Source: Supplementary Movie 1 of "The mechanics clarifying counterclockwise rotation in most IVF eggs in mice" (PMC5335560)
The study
The authors combine filming of mouse in vitro fertilization with computer simulations of beating sperm tails, to study the mechanics of how sperm attached to an egg act on it.

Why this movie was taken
It is the basic observation of real, unmanipulated eggs. Eggs from superovulated ICR females, treated with hyaluronidase to remove the cumulus layers, were placed at one end of a streak of medium (TYH or FHM) on a dish, and ICR sperm from the cauda epididymis were added at the other end. Sperm reach the eggs one by one and bind to the zona pellucida, the coat surrounding each egg. Greyscale light microscopy, recorded with a CCD camera and seen from above; no fluorescent marker. The fields differ between the first and last frames, which carry the printed numbers 1 and 6; these are probably clip or field numbers, not a clock. Other figures that may appear are the authors' measurements per 10 s. Frame interval and scale are not given.

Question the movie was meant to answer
How, if at all, do eggs move once sperm are attached, and how consistent is this from egg to egg?

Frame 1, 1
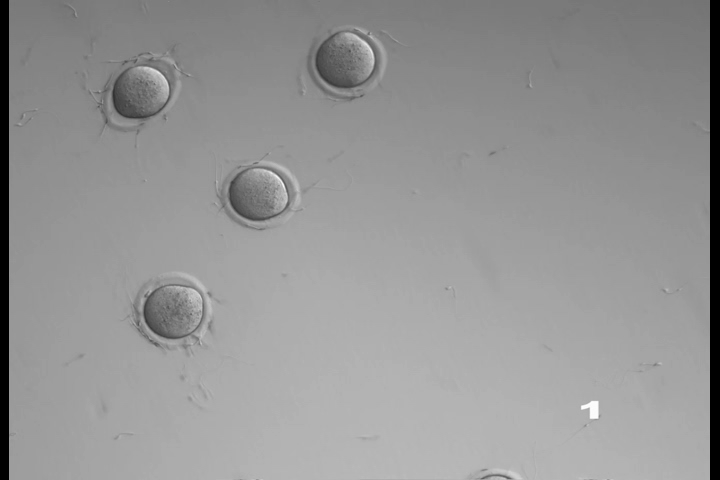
Each mouse egg is a passive sphere that cannot swim, so any sustained movement must come from outside it, either from bound sperm or from flow in the medium. Four whole eggs are in the field, each with granular cytoplasm inside a clear zona pellucida, the glycoprotein coat, and with a perivitelline space that widens on one side in some eggs. Hyaluronidase has stripped the cumulus, so sperm reach the zona directly. In other work, capacitated mouse sperm bind the zona by the head, largely through the ZP2 protein, while dynein keeps bending the tail. A tethered sperm can then no longer swim away, and its beat pushes and twists the egg instead. At this scale viscosity dominates and inertia is negligible, so the egg should move only while net force or torque acts on it. The experiment asks whether many uncoordinated tails cancel out or add up to consistent motion.

Sperm have already attached: heads lie at the zona rims with tails projecting outward or lying along the coat. Their load is uneven, with the upper-left egg crowded and the upper-right one carrying few, while other sperm remain free in the medium. None is clearly inside an egg. One still frame cannot show whether the eggs are moving; the cytoplasm's granules and off-centre position could serve as landmarks for rotation.

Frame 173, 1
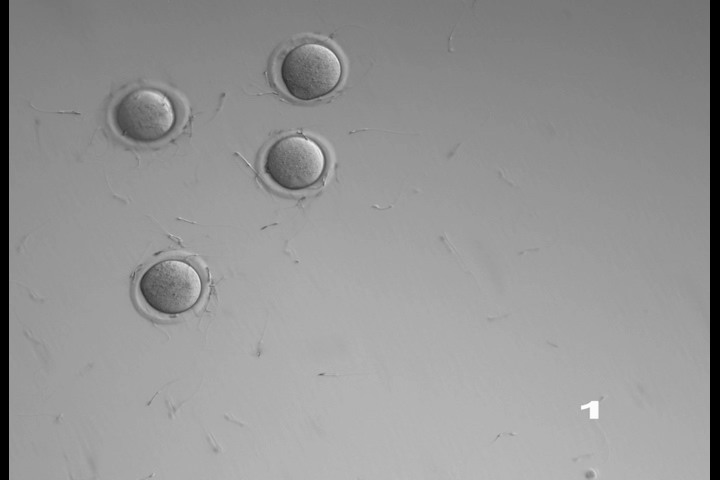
The eggs are both travelling and turning, so the beating of their bound sperm does not simply cancel out. All four turn counterclockwise: zona, bound sperm and cytoplasmic granules go round together by about three-quarters of a turn in the middle egg, nearly half in the two upper ones and a third in the lower one. Timing differs. The lower egg stays still at first and then starts, whereas the upper-left egg, whose oval zona acts as a pointer, turns in the first half and then almost stops. Its changing granule pattern suggests some out-of-plane tumbling as well.

Uniform flow is a poor explanation, because the paths differ: the upper-right egg drifts upward, then left and back down, the middle egg arcs right and then up toward it, and the lower egg creeps slowly upward.

Probably tails lying along the zona supply torque, while uneven sperm placement leaves a net sideways push. Both would shift as the egg turns and carries its bound sperm around, bending its path. Hydrodynamic coupling between neighbours could contribute. The apparent standstill at the end is a held image, since even free sperm stop.

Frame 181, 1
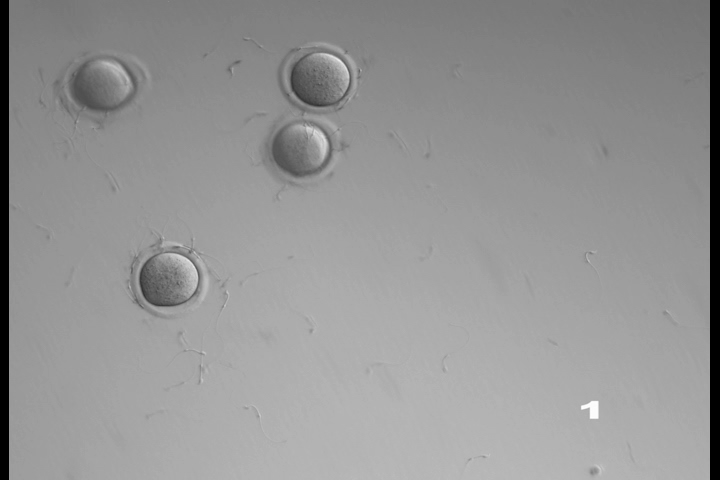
The eggs have taken up a new arrangement, but it appears across a break in the recording: nothing moves during the hold, then every free sperm is replaced at once. This is not a sudden burst of propulsion, and without knowing the time gap or its direction, I cannot give speeds or paths.

The comparison still supports local driving by bound sperm. The upper-left egg is displaced by more than half its diameter and the lower egg hardly at all, while the round body near the bottom edge stays almost in place, which argues against a stage shift or shared flow. The middle and upper-right eggs now sit almost zona to zona, where near-contact could hinder turning or couple their motion. The upper-left and middle eggs are softer in focus, suggesting a height change. The lower egg's blunt corner lies at its lower left rather than its left, possibly through rotation, but one jump cannot establish direction.

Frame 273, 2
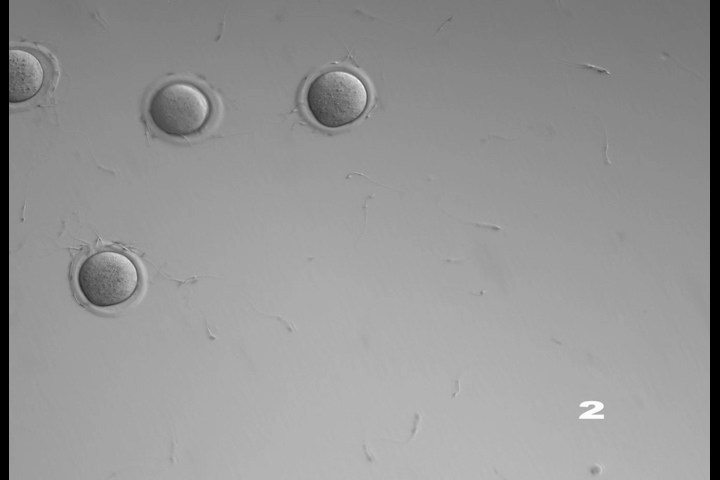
The middle and upper-right eggs first swing as a pair and then come apart, so their near-contact was not a lasting bond. The middle egg circles its neighbour almost zona to zona, from below to its lower left, and the line joining them turns clockwise by about 50 degrees. Meanwhile the upper-right egg itself turns clockwise by a similar amount, coat and cytoplasm together, and the middle egg's zona turns the same way by somewhat less. The two probably pivot as a loosely coupled doublet, through close-range drag or tangled tails. The upper-right egg nearly stops turning once the gap widens.

The middle egg then leaves leftward, while its partner, nudged left at first, moves right and downward. Bound sperm on the upper-right egg's left flank, tails outward, would push it that way.

The lower egg travels left fairly steadily, a sperm tangle keeping pace beside it. Its sperm tuft rocks by only some 25 degrees and partly back, so eggs can translate without sustained spin. The upper-left egg slows as it leaves the field.

Three eggs moving left could share some flow, but unequal speeds and the fourth's reversal require local forces. The stationary round body, possibly stuck to the dish, excludes only a stage shift, not flow as I wrote earlier. Motion looks continuous into number 2, so that label is not a new field.

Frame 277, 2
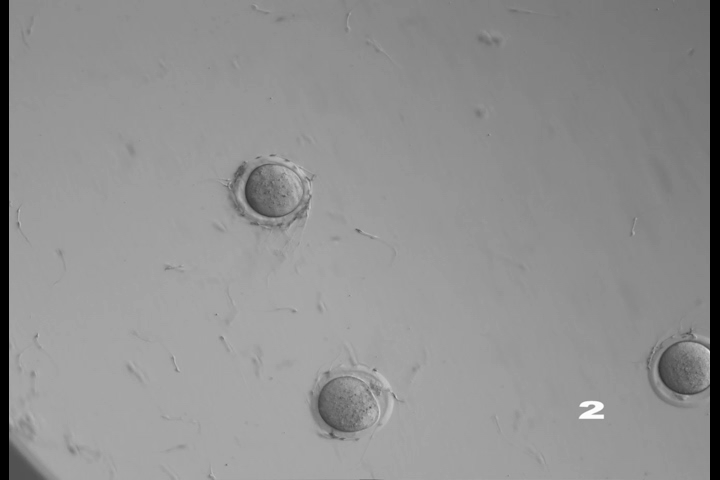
The movie has moved to a different set of eggs, so this change is not egg movement. Three eggs in a new arrangement replace the earlier four, the free sperm are all different, and a curved boundary, probably the edge of the medium, appears at lower left. The number 2 spans both scenes. My earlier note was right that its appearance did not mark a new field, but it may be a clip number shown just before the cut.

These eggs offer a useful comparison of sperm load. The upper egg's zona carries sperm around most of its circumference, densest at its lower right, where tails trail outward. Such all-round pushes could largely cancel as translation yet still leave a torque if the tails share a slant; that is a guess to test. The lower egg sits off-centre in its zona, with a wide perivitelline space at its upper right, perhaps holding a polar body, so that gap could serve as a rotation marker. The egg cut off by the right edge shows fewer sperm. Neither spin nor drift can be judged yet.

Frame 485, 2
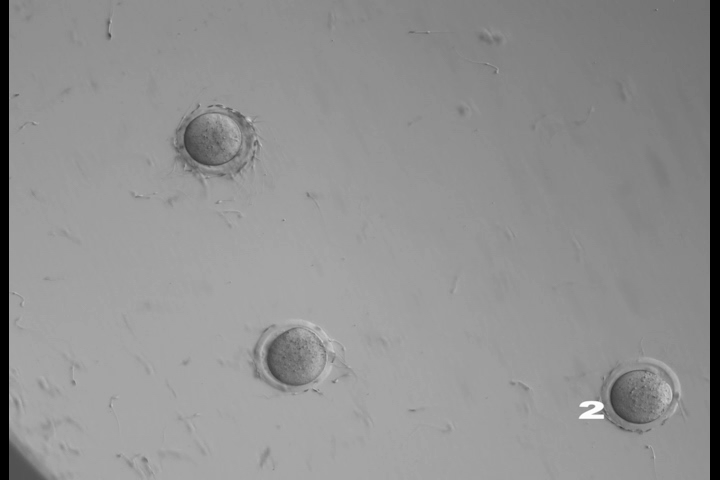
All three eggs are turning counterclockwise as well as travelling, so their bound sperm evidently supply net torque. The lower egg's flattened side and wide perivitelline gap pass from right to top, left, bottom and back to right, one full turn. The upper egg's thinner gap goes round in the same sense at a similar rate. The right-hand egg is not the laggard it seems from its modest sperm load: once fully in view, its granules and perivitelline gap go round by more than one turn, the fastest of the three.

The upper egg also travels a counterclockwise loop: left, down, right, then up. A net push fixed to a rotating egg would bend its path this way. The lower egg makes a smaller loop before leaving up and left. Some shared flow could contribute, but flow alone poorly explains the unequal loops.

My guess that all-round loading would largely cancel translation is not supported, since the most crowded egg ranges widest. The shared spin suggests a common bias, perhaps in tail slant or beat handedness. How fast an egg turns does not simply follow how many sperm it carries.

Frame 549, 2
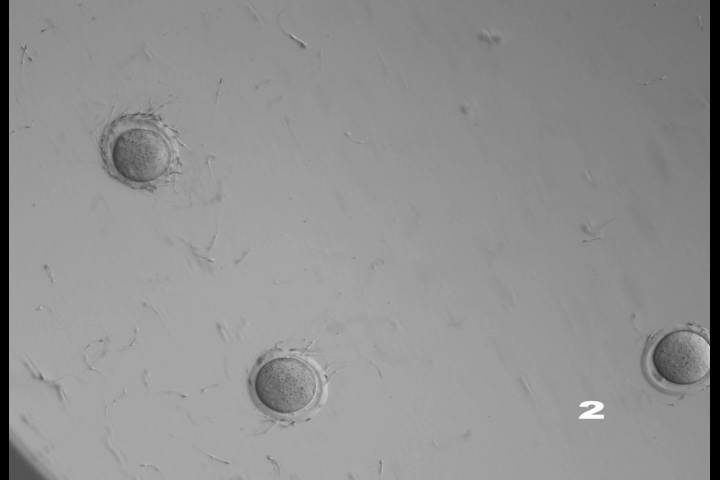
All three eggs keep turning counterclockwise, so torque from their bound sperm is sustained, but unequally. The right-hand egg's perivitelline gap goes from upper right over the top to lower left, somewhat under half a turn. The upper egg's gap passes only from lower right to the top, a little more than a quarter turn. The lower egg, whose granules and bound sperm shift together, manages roughly an eighth.

Travel does not follow spin: the upper egg moves left almost one diameter with a slight downward bend, the lower egg creeps down, and the right-hand egg goes right, then up. Uniform flow cannot give these divergent paths. A rigid swirl would carry the eggs around one another as far as they spin, which they do not do.

My push-fixed-to-the-egg idea now looks too simple, since the upper egg's heading turns much less than the egg does. Probably sperm thrust varies around the zona, or contact with the dish or weak flow adds drift. Torques seem to add more reliably than pushes.

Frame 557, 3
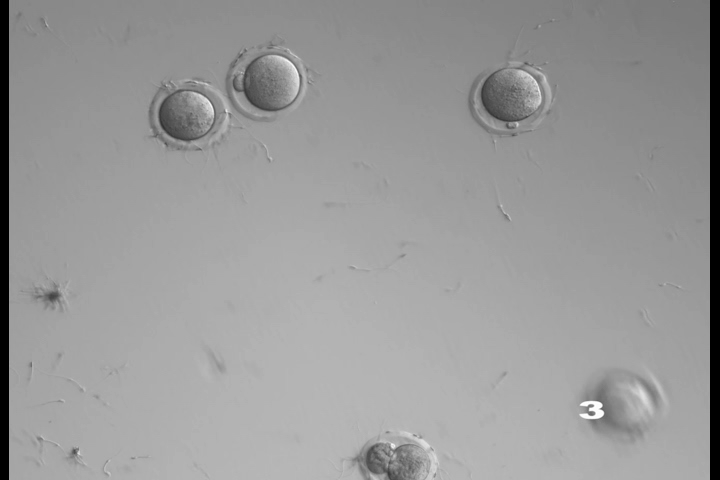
The movie has moved to another group of eggs, so none of this change is egg movement, and spin and drift cannot be judged yet.

The new eggs carry better rotation markers. The middle upper egg has a small round body in its perivitelline space on the left, and the right-hand egg has a smaller one below. These are probably first polar bodies, as expected in ovulated eggs arrested at metaphase II. Sperm on these zonae look sparser and patchier than on the crowded egg of the last field, so the group can test whether fewer tails still give sustained torque. The two left eggs lie almost zona to zona, where near-contact could slow or couple their turning.

The bottom egg contains two unequal, granular masses, more likely fragmentation than cleavage. If its bound sperm turn it, a healthy egg is not required. A blurred, probably higher or lower, round body lies at lower right. The radiating tuft at left is probably a clump of agglutinated sperm.

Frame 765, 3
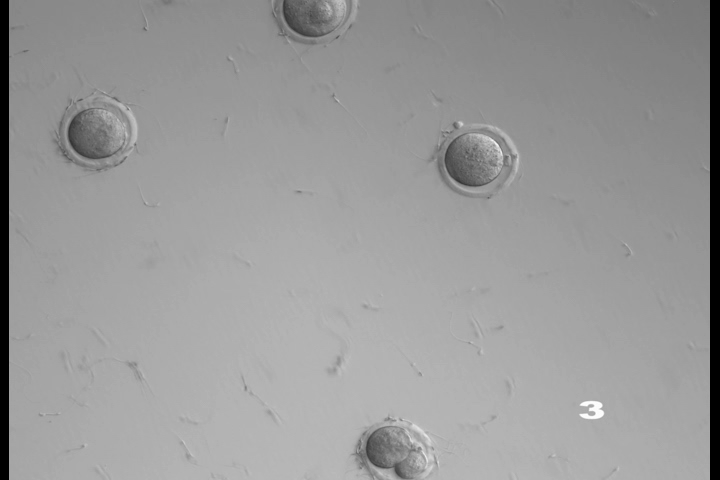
The left egg spins fastest: its granules and the sperm on its zona go round counterclockwise about twice, although it drifts less than its neighbours. The middle upper egg also turns counterclockwise through at least half a circle: its polar body passes from the left under the egg to the right, then overlies the cytoplasm, suggesting added out-of-plane tilt. Starting nearly zona to zona prevents neither from turning, and patchy sperm can supply sustained torque.

The right-hand egg gives a limit to that consistency. Its polar body moves counterclockwise by about 60 degrees, rocks slightly back, then recovers. A small body outside its zona rocks with it, so oocyte and coat turn together. Probably the balance of attached tails fluctuates; its neighbour's close pass may contribute.

The middle and right-hand eggs follow counterclockwise arcs, whereas the fragmented egg goes right and down, then back left and up, in the opposite sense. Its smaller mass first sinks slightly on the left, a counterclockwise swing, then is hidden by the field edge, reappears on the right and swings clockwise toward the lower right. Its turning is therefore not steady in sense. Early drifts resemble a weak counterclockwise swirl, but the fragmented egg's reversal and the left egg's two turns in place favour local driving. The blurred body sharpened into what looks like another egg as it left.

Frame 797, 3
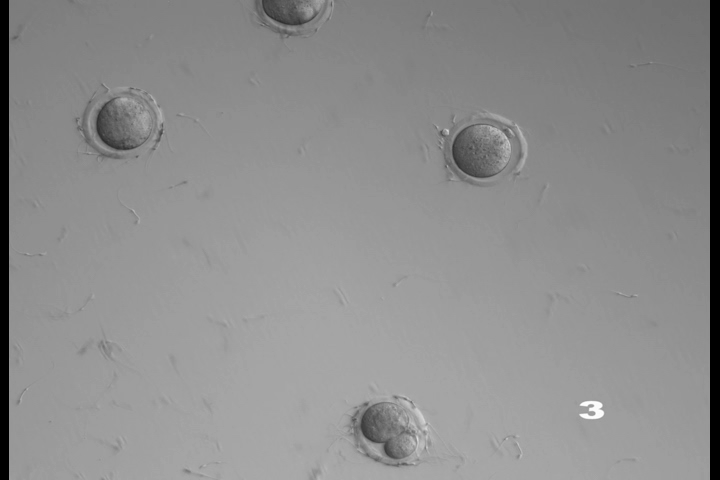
The left egg keeps its rapid counterclockwise spin, about another third of a turn, granules and bound sperm moving together. The right-hand egg turns the same way more slowly, by roughly a tenth of a turn, with no sign of the earlier rocking. Its polar body rises from the right side to the upper right while the small body outside the zona moves from the top toward the left, so coat and oocyte still turn as one unit.

The fragmented egg breaks the pattern. Its smaller mass swings gradually from lower right of the larger one to nearly beneath it, a modest clockwise turn, though some out-of-plane tilt could contribute. If it is real, spin direction is probably set by each egg's own arrangement of attached tails, and a shared handedness can be only a bias. The top egg is partly out of view.

Travel is slow, under half a diameter each: the left egg goes right and then up, the top egg left and up, the right egg slightly right and up, and the fragmented egg up and slightly left. The common upward part could be weak flow, but the sideways divergence, unequal spins and opposing turn favour local driving by bound sperm.

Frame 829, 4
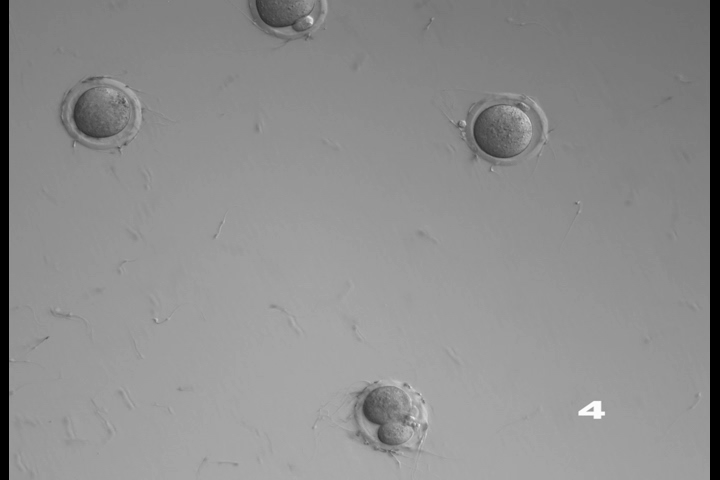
The bound sperm still give each egg its own drift and turn, and the label change to 4 brings no new field, since the same eggs carry on continuously. The left egg again turns farthest, almost a third of a turn counterclockwise, while it moves left and slightly up. The right-hand egg turns counterclockwise by only some 15 degrees, its polar body and the small body outside the zona shifting together, while it travels up and right.

The fragmented egg turns the other way: its smaller mass swings roughly 20 degrees clockwise to nearly beneath the larger one. Tiny bodies appear beside the masses and the smaller one looks flattened, so part of this is probably tilt. The top egg's polar body slides off the cytoplasm into the perivitelline space, also suggesting a roll out of the image plane.

Left and right eggs separate, each by about a third of a diameter. Uniform flow could supply their shared upward drift but not this divergence. Counterclockwise turning is thus common here, but neither its rate nor its axis is fixed.

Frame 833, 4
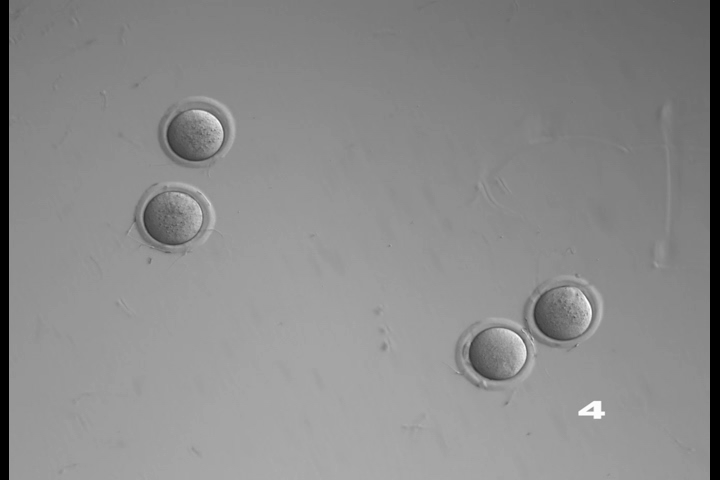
The movie has cut to another group of eggs, so none of this change is egg movement, and spin and drift cannot be judged yet. As with number 2, the label 4 spans two scenes, appearing shortly before the cut.

These four eggs carry far fewer visible sperm. The upper-left egg's zona looks almost bare, with perhaps one tail below it, while the others hold a few at their rims. Sperm may have arrived recently, though some could be hidden above or below the focal plane. The barest egg is a useful near-control: if it stays still while its neighbour turns, flow is a poor explanation.

The eggs form two close pairs, the right-hand one apparently zona to zona. If both partners turn counterclockwise, their facing surfaces move in opposite directions, so drag should slow them. Markers are modest: material in the perivitelline space on the left of the lower right-hand egg, perhaps a flattened polar body, and its partner's coarse granules and flattened upper-right edge.

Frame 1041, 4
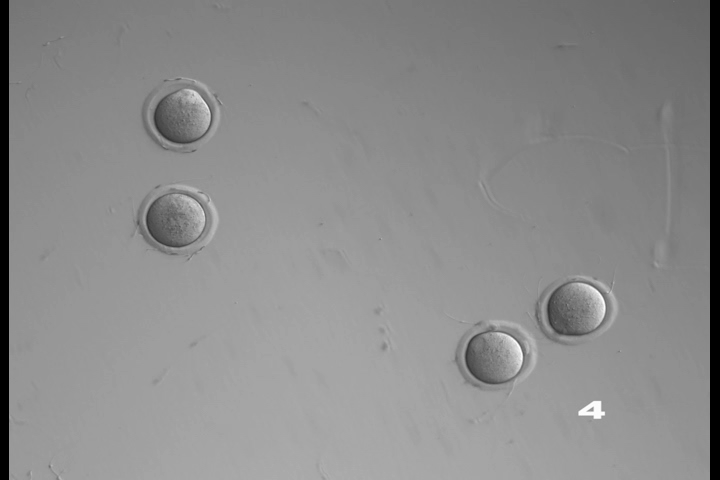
The lower right-hand egg shows that spin sense can reverse without a break. It turns clockwise by about 140 degrees, stalls, and then begins to turn back counterclockwise, its zona, the bodies beside it and its granules shifting together. The clockwise phase starts zona to zona with its neighbour but continues well after they part, so contact alone does not drive it. Probably the balance of its few attached tails changes as sperm bind, detach or swing round.

The other three turn counterclockwise: the upper-left and upper right-hand eggs by more than one turn, the lower-left by most of one. Even a lightly loaded egg thus gets sustained torque. The upper-left egg no longer serves as my near-bare control, because sperm appear around its zona from midway; they may have rolled into focus or newly bound. The upper right-hand egg speeds up once its neighbour moves away, which fits relief from close-range drag.

The lower-left egg travels a nearly closed counterclockwise loop, up, left, down, then right, while its neighbour goes up and left, then partly returns. Such looping revives the idea of a net push carried round with the egg, though weak flow could add drift. The right-hand pair first separates in opposite directions, then partly closes again, which uniform flow cannot explain. The left pair comes closer before parting without stopping either turn.

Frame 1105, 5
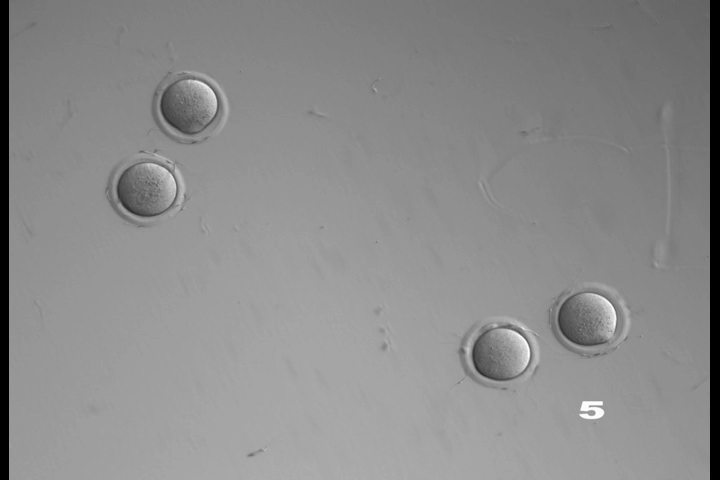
All four eggs now turn counterclockwise, including the lower right-hand one that had earlier gone clockwise, so torque from bound sperm is for the moment consistent in direction across this group. The upper-left egg's peaked edge sweeps steadily from top through left to bottom, about half a turn. Its lower neighbour carries its sperm tufts around with the zona, from lower left under the egg to the right side, about a third of a turn. The right-hand pair turns less, roughly a quarter turn or slightly under: one egg's perivitelline body moves from upper left to left, and the other's flattened edge from lower left to lower right.

The paths differ again: the lower-left egg goes up, then increasingly left, while the upper right-hand egg goes down, then right. The line joining each pair tilts slightly clockwise, whereas a counterclockwise swirl would carry it the other way, so flow is a poor explanation for the spin. The slower right pair could reflect close-range drag or simply different sperm loads. The same eggs continue under number 5.

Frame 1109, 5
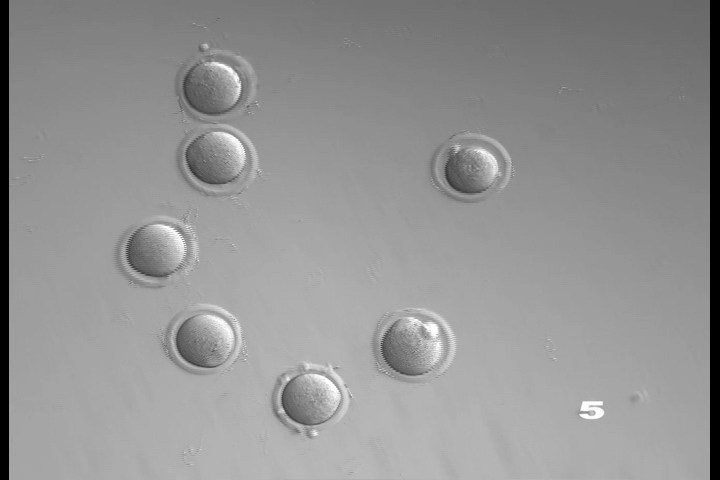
The movie has cut to another group of eggs, so none of this change is egg movement. The label 5 again spans two scenes, appearing before the cut.

Seven eggs are now in one field, enough to test how consistent the spin is. Markers are good: the lower right-hand egg has a bright body set against its upper right, probably a polar body, and the upper right-hand egg has granular material at upper left in a wide perivitelline space. The top egg and the bottom egg carry small bodies outside the zona, perhaps leftover cumulus cells. Sperm are visible at most rims in modest numbers.

Edges look serrated, probably because two moments are interlaced in one frame. The serration is strongest on the left and lower right-hand eggs, hinting at unequal speeds, and the concentric granule texture in the two right-hand eggs hints at spin. Direction cannot be judged yet. The top two eggs nearly touch, while the isolated upper right-hand egg offers a comparison for neighbour drag.

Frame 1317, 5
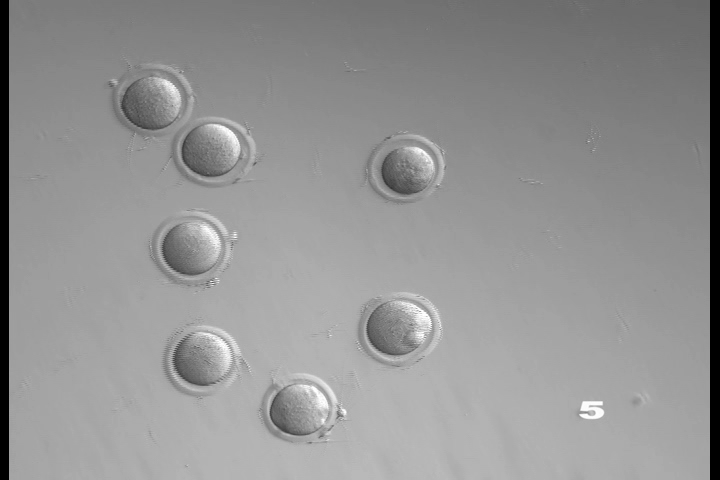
Spin direction is not universal: the bottom egg turns clockwise, so its bound sperm supply torque opposite to that on other eggs. The small bodies around its zona shift together, roughly half a turn overall, making misidentified markers or pure tilt unlikely; the turning slows toward the end. Meanwhile the lower right-hand egg's polar body goes round counterclockwise more than one and a half times. These neighbours' opposing spins rule out a common swirl as the cause; each egg's own arrangement of tails probably sets the direction. The bottom egg's path also bends clockwise, right, down, then left, about as far as it spins, which supports a net push carried round with the egg.

The top pair moves as one body: the line joining the two eggs, the top egg's coat and its neighbour's coat all turn counterclockwise by about 45 to 50 degrees. Near-contact or tangled tails probably lock them, so torque turns the doublet slowly instead of spinning each egg.

The two left eggs approach closely and then separate. The lower makes well over one counterclockwise turn; the upper rolls irregularly at first, then turns most of a circle in that sense after they part. The isolated upper right-hand egg drifts left by most of a diameter and turns counterclockwise by about 110 degrees, rocks back a little, then resumes. Isolation therefore does not guarantee steady spin.

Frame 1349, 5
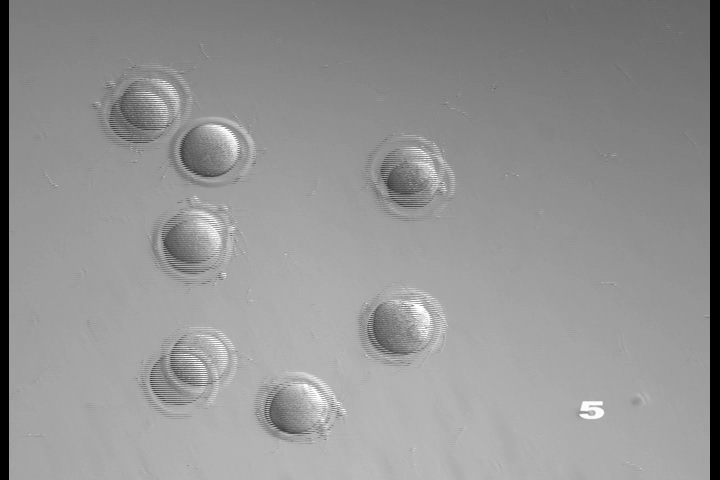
Before the recording pauses, bound sperm still turn three eggs counterclockwise: the egg below the near-touching top pair, whose two outside bodies shift together, the lower-left egg and the lower right-hand egg, each by roughly 10 to 15 degrees. The bottom egg does not turn at all, so its clockwise spin has already run down. Then every tail, bound and free, stops at once, which means a held image rather than sperm losing motility.

The eggs then appear double because the current frame interlaces that held image with another moment. This is not cleavage or new eggs: the same group has been displaced across a gap of unknown length or even direction, so I give no speeds. The lower-left egg lies about a third of a diameter down and left, and the isolated egg a little down and right, while the top egg's neighbour has hardly moved. Local driving explains this better than a shared drift.

The top egg has shifted around that neighbour by about 12 degrees, still nearly zona to zona, and its outside body has turned by a similar small amount. That supports coupling within the pair.

